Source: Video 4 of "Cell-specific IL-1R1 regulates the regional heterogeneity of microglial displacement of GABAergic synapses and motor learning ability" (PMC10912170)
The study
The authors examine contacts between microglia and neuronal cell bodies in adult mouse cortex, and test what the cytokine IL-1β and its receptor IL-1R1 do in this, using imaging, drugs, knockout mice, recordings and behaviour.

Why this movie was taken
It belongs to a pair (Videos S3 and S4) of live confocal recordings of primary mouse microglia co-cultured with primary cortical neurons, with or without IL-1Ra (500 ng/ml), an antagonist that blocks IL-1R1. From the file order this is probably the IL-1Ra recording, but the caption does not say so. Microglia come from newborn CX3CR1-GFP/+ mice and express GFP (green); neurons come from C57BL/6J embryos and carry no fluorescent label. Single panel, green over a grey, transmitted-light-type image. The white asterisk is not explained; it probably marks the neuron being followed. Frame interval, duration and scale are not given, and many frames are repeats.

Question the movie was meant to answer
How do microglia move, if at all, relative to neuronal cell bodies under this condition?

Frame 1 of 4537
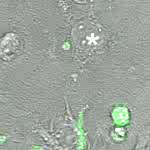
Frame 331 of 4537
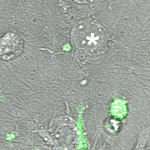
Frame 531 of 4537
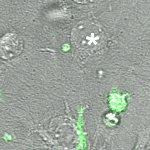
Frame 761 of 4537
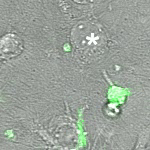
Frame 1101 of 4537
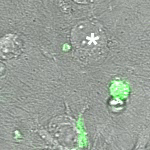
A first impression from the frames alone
The attached body stays at the microglia's rear, and the cell mostly travels away from it. Seen: the refractile body stays behind the microglia in every sampled frame. It wobbles and swings round the rear, but never moves to the front, even while the front makes side projections, repolarises, folds a veil back and regrows. Net travel is roughly along the line from body to cell. Established: in crawling leukocytes, surface-bound material can be carried rearward and collect at the uropod. Inference: the body marks, or may help stabilise, a long-lived rear, so the approach to the neuron could reflect intrinsic persistence along this axis instead of attraction to the soma. This alternative bears directly on the movie's question.

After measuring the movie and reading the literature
A crawling microglia keeps one body behind it
One cultured mouse microglia crawled to a neuron with a round body always on its trailing side, but the line from body to cell predicted its direction no better than assuming a straight path, so steering by the body is untested.

In a co-culture, one rounded GFP-positive microglia crawls to a neuron with a refractile ball attached. The first reader noted that the ball never leaves the rear and proposed that it marks or stabilises polarity, so the approach might be persistence and not attraction.

The key test of that cause cannot be run: no moving body-free cell is available, and nothing removes the body or labels the rear cortex. The test that could be run is unfavourable. The body-to-cell axis predicts the next step better than a fixed upward direction in only 4 of 13 blocks before the mid-movie splice and 6 of 13 after it. The axis adds nothing beyond the path being nearly straight.

The observation itself holds in this one cell. The body trails in all 568 kept frames, with the axis between 69 and 94 degrees, where 90 is up. The cell advances along that axis in 25 of 26 blocks on a path barely longer than its net travel, 39 against 36 px and 23 against 22. Drift is under 1 px within each half.

Two results lean toward the reader. The axis fits heading better than the bearing to the neuron in 8 of 13 blocks before the splice and all 13 after, although by then the soma is in the way. After contact the cell slides along the soma, its distance unchanged.

One result leans the other way. In frames 1441-2241 the heading is 130 degrees, interval 119-143, overlapping the neuron's bearing of 138-142 and outside the axis range of 75-89. That is the reader's own refutation criterion, met in one slow stretch of about 6 px. Persistence and attraction therefore remain unseparated.

Simple carriage at the rear explains most of this. Before the splice body and cell share headings; afterwards they differ by 14 and 33 degrees as the cell changes shape, so the link is not strictly rigid. A freely hinged tow misses the pre-splice axis by about 15 degrees but fits slightly better than a constant axis afterwards. How the body attaches is inferred. Its weak green signal leaves open that it is part of a microglia.

The passages and figures of the source paper that I read do not mention an attached body. Its Fig. S4, the only plot of this experiment, could not be opened. The nearest known result is bacterial colonies carried on the neutrophil uropod without loss of velocity; Dictyostelium also drag particles for hours. What remains new is one microglial example.

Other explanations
1. Freely hinged tow, about 10%. A towed-point model predicts the axis ending at 95-98 deg before the splice; observed 81. But after the splice the tow model fits slightly better than a constant axis (rms 4.2 vs 5.7 deg), so tow is only disfavoured in one half.
2. The body stabilises the rear and so sets persistence, about 10%. For: axis beats soma bearing in 21/26 blocks. Against: no better than a fixed direction; lead-lag correlation changes sign between halves; f1441-2241 departs from the axis. Not excluded.
3. Attraction to the soma contributes to heading, about 30%, compatible with carriage. For: f1441-2241; soma distance falls in 13/13 pre-splice blocks. Against: f761-1441 heading 73 vs bearing 126-138; bearing loses to the axis in 8/13 pre-splice blocks; after contact only 7/13 blocks approach.
4. The body is a bleb, tail or dying part of a microglia, about 40%, compatible with carriage. For: its far half is weakly green, 17-33, against background 5-6 and bright neuronal granules 4.5. Against: defocus, chroma compression or autofluorescence could do this.
5. Drift: excluded for the net motion.

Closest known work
Nearest: PMC3174955 (opened). Neisseria microcolonies held on the uropod of migrating human neutrophils, some carried from pseudopod to uropod, with velocity not impaired; it cites earlier work on protein-coated latex beads. Same: surface material held at the rear of a crawling phagocyte. Differs: cell type, cargo.
PMC6364505 (opened). Dictyostelium drag attached particles, mean attachment 224 min, and loaded cells still follow chemoattractant. Same: long carriage by a crawling amoeboid cell. Differs: organism, synthetic particles; no rear position in the passages read.
PMC9674339 (not opened, search opening only): zebrafish microglia engulfing apoptotic neurons.
Left as new: one microglial example, with a measured axis.

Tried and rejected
Template-matching body track, several pixels off, replaced by the ring filter. Lead-lag correlation: opposite signs in the two halves, uninformative. Pre-splice tip direction: cell too round. S3 cell as persistence control: hardly moves. Small green fragment at left, net 63 px over 91 px before the splice: moves with no visible body, but too small to call a cell. The a check mask merged body and cell after the splice and was not used for headings. My earlier wording that the axis stayed within a few degrees of upright was wrong: the range is 69-94 deg. My earlier claim that the pair travels as a unit holds only before the splice.

